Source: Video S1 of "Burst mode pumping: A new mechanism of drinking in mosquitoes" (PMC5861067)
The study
The authors use synchrotron x-ray imaging of live female Aedes mosquitoes, with a mathematical model of fluid flow, to study how two muscular pumps in the head, the cibarial pump (nearer the proboscis) and the pharyngeal pump (nearer the esophagus), move liquid food.

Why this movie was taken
It is a representative recording of the head of one Aedes vexans during drinking. The mosquito was glued to a pin by the thorax, with its proboscis tip in a drop of sugar water mixed with an iodine contrast agent. X-rays were tuned just above the iodine absorption edge, so the solution looks dark and intensity changes in the food path reflect its movement. Air-filled tracheal tubes are also present in the head. Single side (lateral) projection, greyscale, recorded at 30 frames per second; field of view 1.3 x 1.0 mm (2.24 µm per pixel). A camera overlay gives date and clock. The file also contains a title card, and many frames are repeats, so playback may not be real time throughout.

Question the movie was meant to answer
How do the pumps and the fluid in the head move during drinking, and with what timing?

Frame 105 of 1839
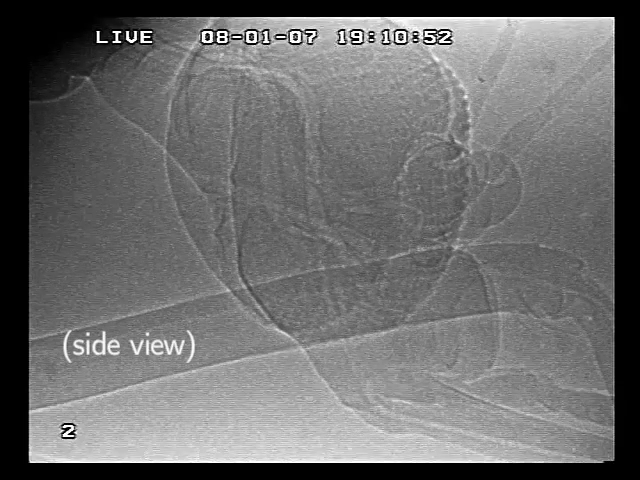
A female mosquito drinks with two muscular pumps set in series in her head. From other work, dilator muscles running from the head wall pull on stiff cuticular plates, enlarging each chamber and lowering its pressure. The cibarial pump draws liquid up the narrow food canal of the proboscis. The pharyngeal pump, deeper in the head, receives it and sends it on to the esophagus. When the muscles relax, elastic recoil of the plates probably helps empty each chamber, while valve-like constrictions limit backflow. Iodine in the sugar water should make a filling chamber darken and an emptying one lighten, so the recording can test how the two pumps are coordinated.

Here the head is seen from the side, with the beaded lenses of the compound eye along its front edge, the rounded antennal base beside it and the mouthparts running forward below. Fine edges inside the head probably mark cuticle, muscle and air-filled tracheae. The broad band crossing the head continues past its outline, so it is probably an overlying leg rather than part of the food path. No distinctly dark, iodine-filled chamber stands out, so the pumps may be collapsed or holding little liquid, but one still frame cannot separate rest from a moment between strokes.

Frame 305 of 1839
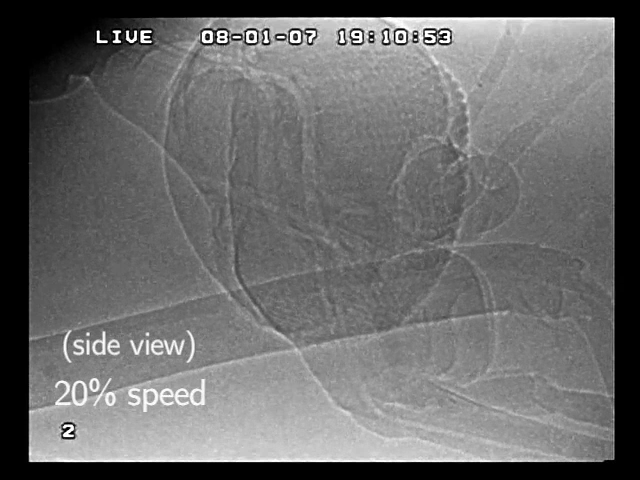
The mosquito is pumping steadily: both pumps fill and empty several times here, as faint changes in iodine darkness inside the head. Once the action is slowed, the tissue beneath the arched edges deep in the rear of the head, where the pharyngeal pump should lie, darkens three times in the first 0.6 s of real time, roughly a quarter of a second apart. Each darkening is over in about a tenth of a second, as expected if iodine solution enters the chamber and is quickly passed on. By the end of this interval the third filling is already fading.

A smaller region low in the head behind the clypeus, the likely cibarial pump, darkens before the second and third pharyngeal fillings and pales as they occur. That order fits liquid being handed from the first pump to the second. In other mosquitoes the cibarial pump also begins to expand before the pharyngeal pump (PMC4604556).

The whole head also shifts by roughly 10 µm against the still band crossing it, so that band is probably an overlying leg. The clock runs from 52 to 55 s, then returns to 52 s at 20% speed, so the same drinking is being shown again.

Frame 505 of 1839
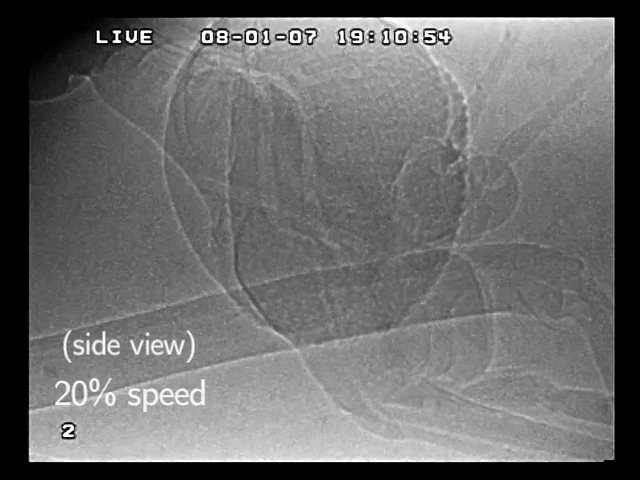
The pharyngeal pump fills and empties about six times in this 1.3 s of real time, a steady rhythm near 4 strokes per second, and it is caught full at the end. At each stroke the tissue under the arch in the rear head darkens for about a tenth of a second, then pales, which fits iodine solution entering the opened chamber and leaving toward the esophagus. In other Aedes a pumping frequency near 4 per second has been recorded (PMC4604556).

The cibarial pump works in alternation. Its region behind the clypeus darkens 0.05–0.1 s before each pharyngeal filling and pales as the rear chamber darkens, so the first pump appears to load while the second is closed and then empty into it. 

The arched, light-edged structure changes with each filling: its shoulder slopes inward and its front edge fades, then both recover. These edges are probably air-filled tracheae lying against the pump and pushed aside as it swells, a sign of dilator muscles opening the chamber. The head nods too, its eye margin moving 3–8 µm and back in time with the strokes. That could be recoil from the pump muscles or a pull on the proboscis, but it does not account for the darkening inside the chambers.

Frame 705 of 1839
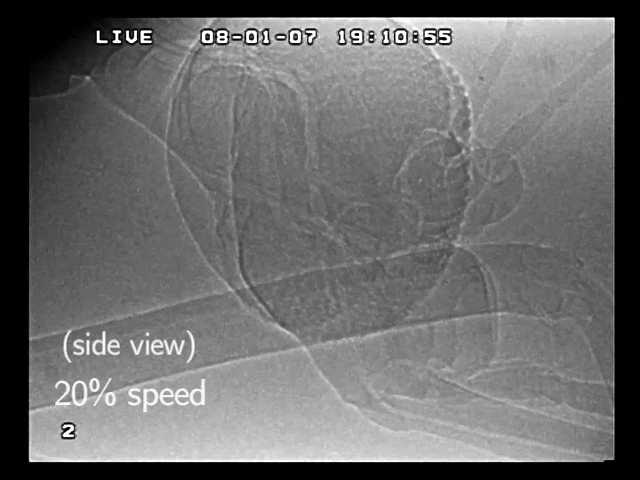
The mosquito keeps pumping and then slows to a stop, at least briefly. The pharyngeal filling just seen empties within about 0.1 s, and three more follow. The gaps between fillings lengthen from just over a quarter of a second to about a third, and after the last one the chamber stays pale for over 0.4 s, to the end of the interval. The rear chamber lightens after every stroke, so the iodine solution does leave it, presumably toward the esophagus.

The cibarial pump again darkens 0.05–0.1 s before each of the three fillings and pales during them. In the pause its region starts pale and darkens only weakly and slowly, so the whole two-pump cycle has probably slowed, and not the rear pump alone.

The arched tracheal edges deform with the strokes and hold their rounded shoulder in the pause. As pumping slows, the eye margin and antennal base rise by over 10 µm and the rear of the head moves forward by about as much, changing how structures overlap. This is probably a slow turn of the head or an adjustment of posture. It starts before the last strokes, so the pause cannot be its only cause.

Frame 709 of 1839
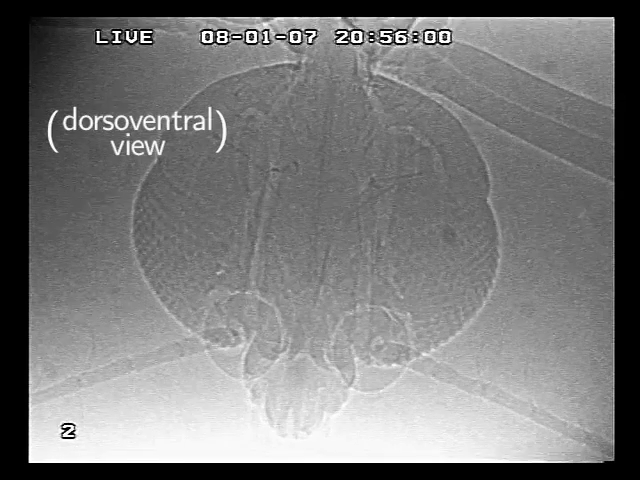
The mosquito's two pumps are now seen from above or below instead of from the side, so the change of shape is a new projection and not a pump stroke. The clock jumps from 19:10:55 to 20:56:00, which makes this a separate recording about 1 h 45 min later, and the frame does not show whether it is the same animal.

The compound eyes bulge on both sides, the round antennal pedicels flank the clypeus at the front, and the neck joins behind. The pumps should lie in series along the midline between clypeus and neck, so this view could show them widening sideways. Only faint, narrow dark streaks run there, perhaps pump walls or thin liquid, with no clearly iodine-filled chamber.

Light lengthwise tracks and a curved edge lie beside the midline, probably tracheae or cuticular struts. This supports caution over the side-view arch, which may be a neighbouring airway moved by the pump and not its wall.

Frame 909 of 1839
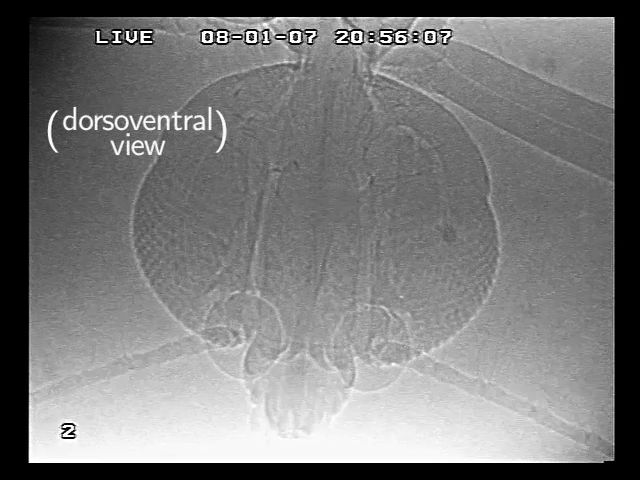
Both pumps keep cycling, now seen along the midline. A patch toward the neck, the likely pharyngeal pump, repeatedly darkens for a single brief look and pales, while a patch just behind and within the clypeus, the likely cibarial pump, darkens and pales at roughly 2.5–3 cycles per second. The front patch is usually pale when the rear one is dark, as expected if one chamber loads while the other is empty and then passes its liquid on. About 3 s in, both stay pale for about 0.7 s before pumping resumes, so the rhythm is broken by a short pause.

At the end the pharyngeal patch is pale and the cibarial patch is partly dark, so the rear pump is between fillings and the front one is probably reloading.

A slower movement runs alongside. The curved edge beside the midline becomes a fuller arch, and a small bright structure behind one antennal base dims and stretches, gradually over about a second. The same happened about a second into the recording and then reversed quickly. These changes span several pump strokes, so they are not strokes; a slight roll of the head or a slow shift of tracheae and soft tissue is more likely.

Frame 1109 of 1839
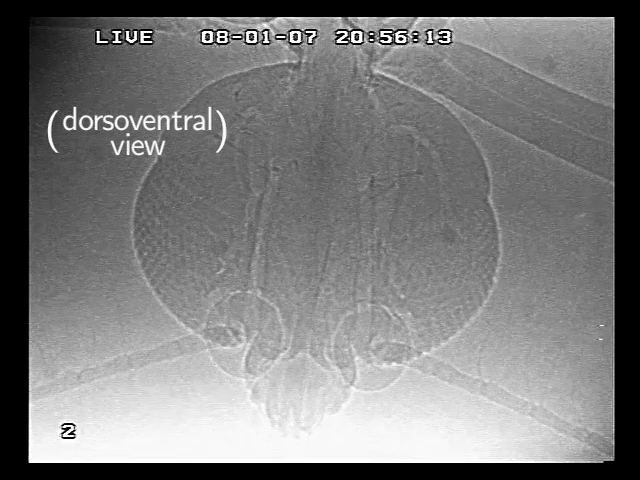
The pharyngeal pump is caught full at the end of this interval, with the cibarial pump emptied. The diffuse dark patch on the midline toward the neck is iodine solution in the rear chamber: it appears briefly again and again, strongest about four to five seconds in, and each time is gone by the next look about 0.13 s later. The patch at the clypeus pales as the rear patch darkens and recovers afterwards, so liquid is probably moving from the first pump into the second on each stroke.

The rhythm is interrupted once, around clock 9–10 s, when both chambers stay pale for about 0.7 s. With neither filling, the mosquito has probably paused its intake and is not just pumping with one chamber. Pumping then resumes, and some of the darkest pharyngeal fillings so far follow.

The slow change in the arch and in the small bright structure behind one antennal base runs on its own schedule. It ends within the first second, then returns toward the end, about 6 s after the previous one, with the head outline moving only a micrometre or two. Many pump strokes pass in between without it, which supports a slow shift of the head or its tissues as the cause.

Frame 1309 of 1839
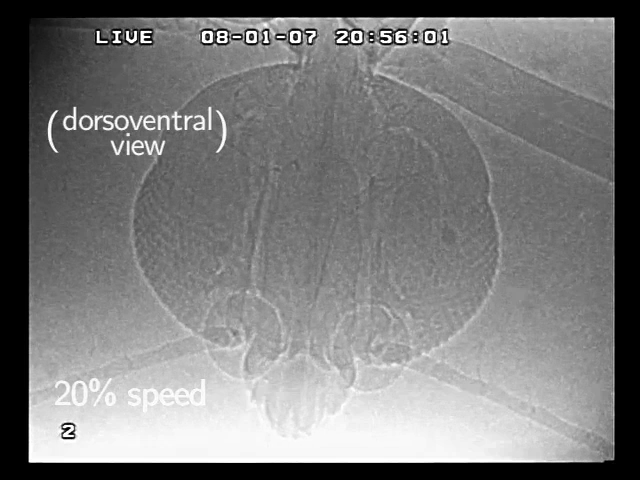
The handover between the two pumps can be followed stroke by stroke once the recording is slowed. In the first 0.8 s of the replay the cibarial patch at the clypeus darkens gradually, taking a few tenths of a second, then pales within about 0.1 s. As it pales, the pharyngeal patch toward the neck darkens sharply, and within roughly another 0.1 s it has begun to clear. This happens twice, about 0.45 s apart, with cibarial filling peaking 0.05–0.1 s before pharyngeal filling. The first pump therefore probably loads slowly through the long, narrow food canal and discharges fast into the opening second pump. The final moment shows the second stroke ending, with the cibarial patch pale and the pharyngeal one fading.

Before the replay, in the last full-speed second, both chambers stay pale for about half a second, another short pause in drinking. The clock then returns from 16 s to 0 s, so the slowed strokes belong to the start of the recording and are not additional ones.

The arch beside the midline is becoming fuller and the bright structure behind the antennal base is changing again, but steadily across the two strokes. That is the slow movement noted earlier and does not mark pump opening.

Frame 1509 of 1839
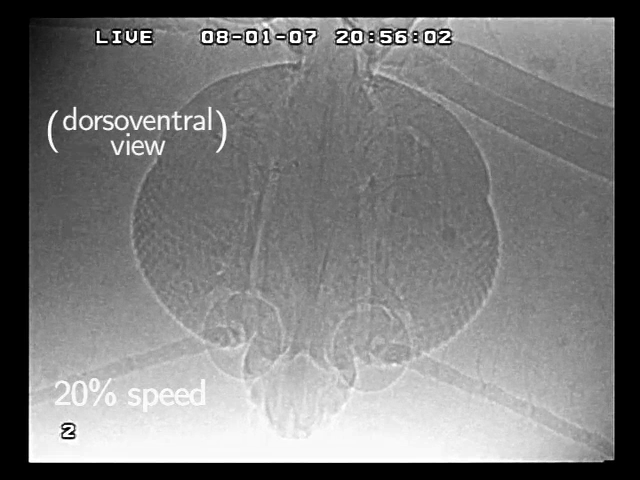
The two pumps run through three more strokes in this 1.3 s of real time and then wait. The pharyngeal patch toward the neck darkens at intervals of 0.3–0.4 s, each time for about a tenth of a second, and each time just after the cibarial patch reaches its darkest and starts to pale. The rear chamber returns to the same pale level between strokes, which is what emptying into the esophagus would look like.

After the third stroke the pharyngeal pump stays empty for at least 0.3 s, while the cibarial patch darkens only slowly and is still filling at the end. The stroke interval is thus not fixed: a slow cibarial refill delays the next pharyngeal filling. Whether the nervous system or the inflow sets that delay cannot be told from darkness alone.

The slow change in the arch and the small bright structure reaches its extreme about 0.5–0.7 s into the interval and then snaps back in about 0.2 s. The antennal bases and eyes shift by only a micrometre or two at the same time. It builds up across several strokes and relaxes once, so it is probably a slow head or tissue movement and not pump recoil.

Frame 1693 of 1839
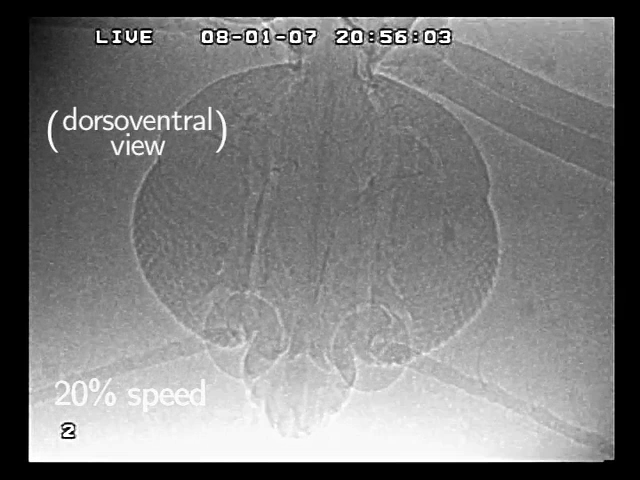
The mosquito makes three regular strokes and then pauses. The cibarial patch finishes its slow filling and pales as the pharyngeal patch darkens, ending a gap of about half a second since the previous stroke. Two more handovers follow, each about 0.32 s after the last, with the cibarial patch again leading by roughly 0.08 s. The pharyngeal patch clears each time within about 0.1 s.

After the third stroke both chambers stay pale for about 0.4 s, and only at the very end does the cibarial patch begin to darken. This is the slowed start of the pause already seen about 3 s into the recording. With the cibarial pump not refilling, the pause begins at the intake side: either its dilator muscles are held off or no liquid is coming up the proboscis, and the darkness alone cannot say which.

The arch beside the midline and the small bright structure behind the antennal base change little across these strokes, apart from one brief flicker in the bright structure near the third. Their stillness while both pumps work confirms that the earlier slow changes in them were not pump strokes.

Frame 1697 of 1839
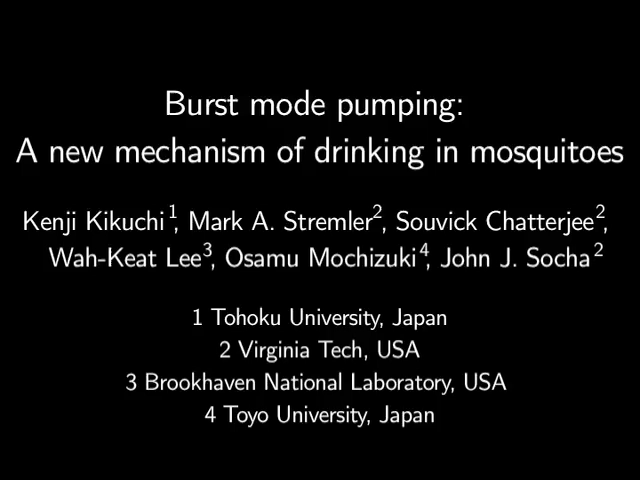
The mosquito's pumps are no longer on view: the recording gives way to a closing title card, so this interval adds no evidence of a stroke, rest or the end of drinking. The cibarial refilling that was just beginning cannot be followed further. The slowed replay stops near 3 s, within the roughly 16 s already shown at full speed, so the cut is editorial; at full speed pumping resumed after this pause.

The card gives the title of the authors' wider work, on "burst mode pumping", and does not describe these strokes. The opening card named this sequence "continuous mode pumping", and the behaviour fits: small, repeated fillings of similar size passed from the cibarial to the pharyngeal pump, with short pauses. In another recording from the same study a burst fills the pharyngeal pump in one large stroke lasting about a quarter of a second, with a rear-head darkening about two to four times that of the strokes followed here. No filling of that size was seen. Absolute volume and the pressure developed remain unmeasured, because darkness in a single projection reports only how much iodine lies along the beam.

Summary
A mosquito drinks with two muscular pumps in series. From other work, dilator muscles enlarge each chamber to draw liquid in, and elastic recoil helps push it onward. Here the two work as an alternating pair in continuous-mode pumping, as the opening card names it. In the side view (clock 19:10:52–55, then replayed at 20% speed), the pharyngeal region in the rear head darkens with iodine 12 times in about 3 s, near 4 strokes per second, before the strokes spread out and stop for over 0.4 s. The region behind the clypeus, the likely cibarial pump, darkens 0.05–0.1 s before almost every pharyngeal filling and pales during it. The dorsoventral view is a separate recording, probably of another animal, starting at 20:56:00. It runs for about 16 s, and its first 3 s are replayed slowly. There the same alternation appears on the midline, with eight strokes 0.3–0.5 s apart in the replay, and pumping broken by pauses of about half to one second. Nearby tracheal edges deform with each stroke in the side view.

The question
Largely answered. Both pumps cycle, and the cibarial pump leads. It fills slowly, empties in about 0.1 s, and the pharyngeal pump fills as it empties, then clears about 0.1 s later. The lead averages about 0.075 s in both views, roughly 30% of the cycle at 4 strokes per second and 20% at the slower dorsoventral rhythm. Frames 381 and 397 show the two phases from the side; frames 1221 and 1229, and 1621 and 1629, show them dorsoventrally. Frames 505 and 1109 catch the pharyngeal pump full. The rhythm is flexible: about 4 per second in the first recording and 2.5–3 in the second. The movie does not give volume, pressure or muscle activity, and the valves between pumps are inferred from one-way order, not seen. No stroke here approaches the size of the bursts in the study's other recordings, so the closing card's title refers to the wider paper.

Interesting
First, pauses and a slow tissue movement may be linked. In the dorsoventral recording the arch and a small bright structure shift slowly and snap back near 1, 7 and 13 s (frames 749, 929 and 1097), and both pumps pause about 1.5–2.5 s after each (frames 793–813, 989–1009 and 1169–1185). This might reflect a cycle of about 6 s in heartbeat, ventilation or gut activity, or chance. The timing is fairly clear, but three cycles give low confidence; longer recordings with simultaneous heart or crop imaging would test it.

Second, the head nods by 3–8 µm with each side-view stroke, its extreme coming at or just after pharyngeal filling. Muscle reaction or a pull on the proboscis could cause this. I am confident of the nod and unsure of the cause; tracking the proboscis and head while the drop's resistance is varied would help.

Third, probable tracheae beside the pharyngeal pump move with it (frames 493–513). Pumping might therefore help ventilate the head. The movement is clear, ventilation is a guess. Tracking tube diameter with pump width, during drinking and rest, would show whether air is actually squeezed.

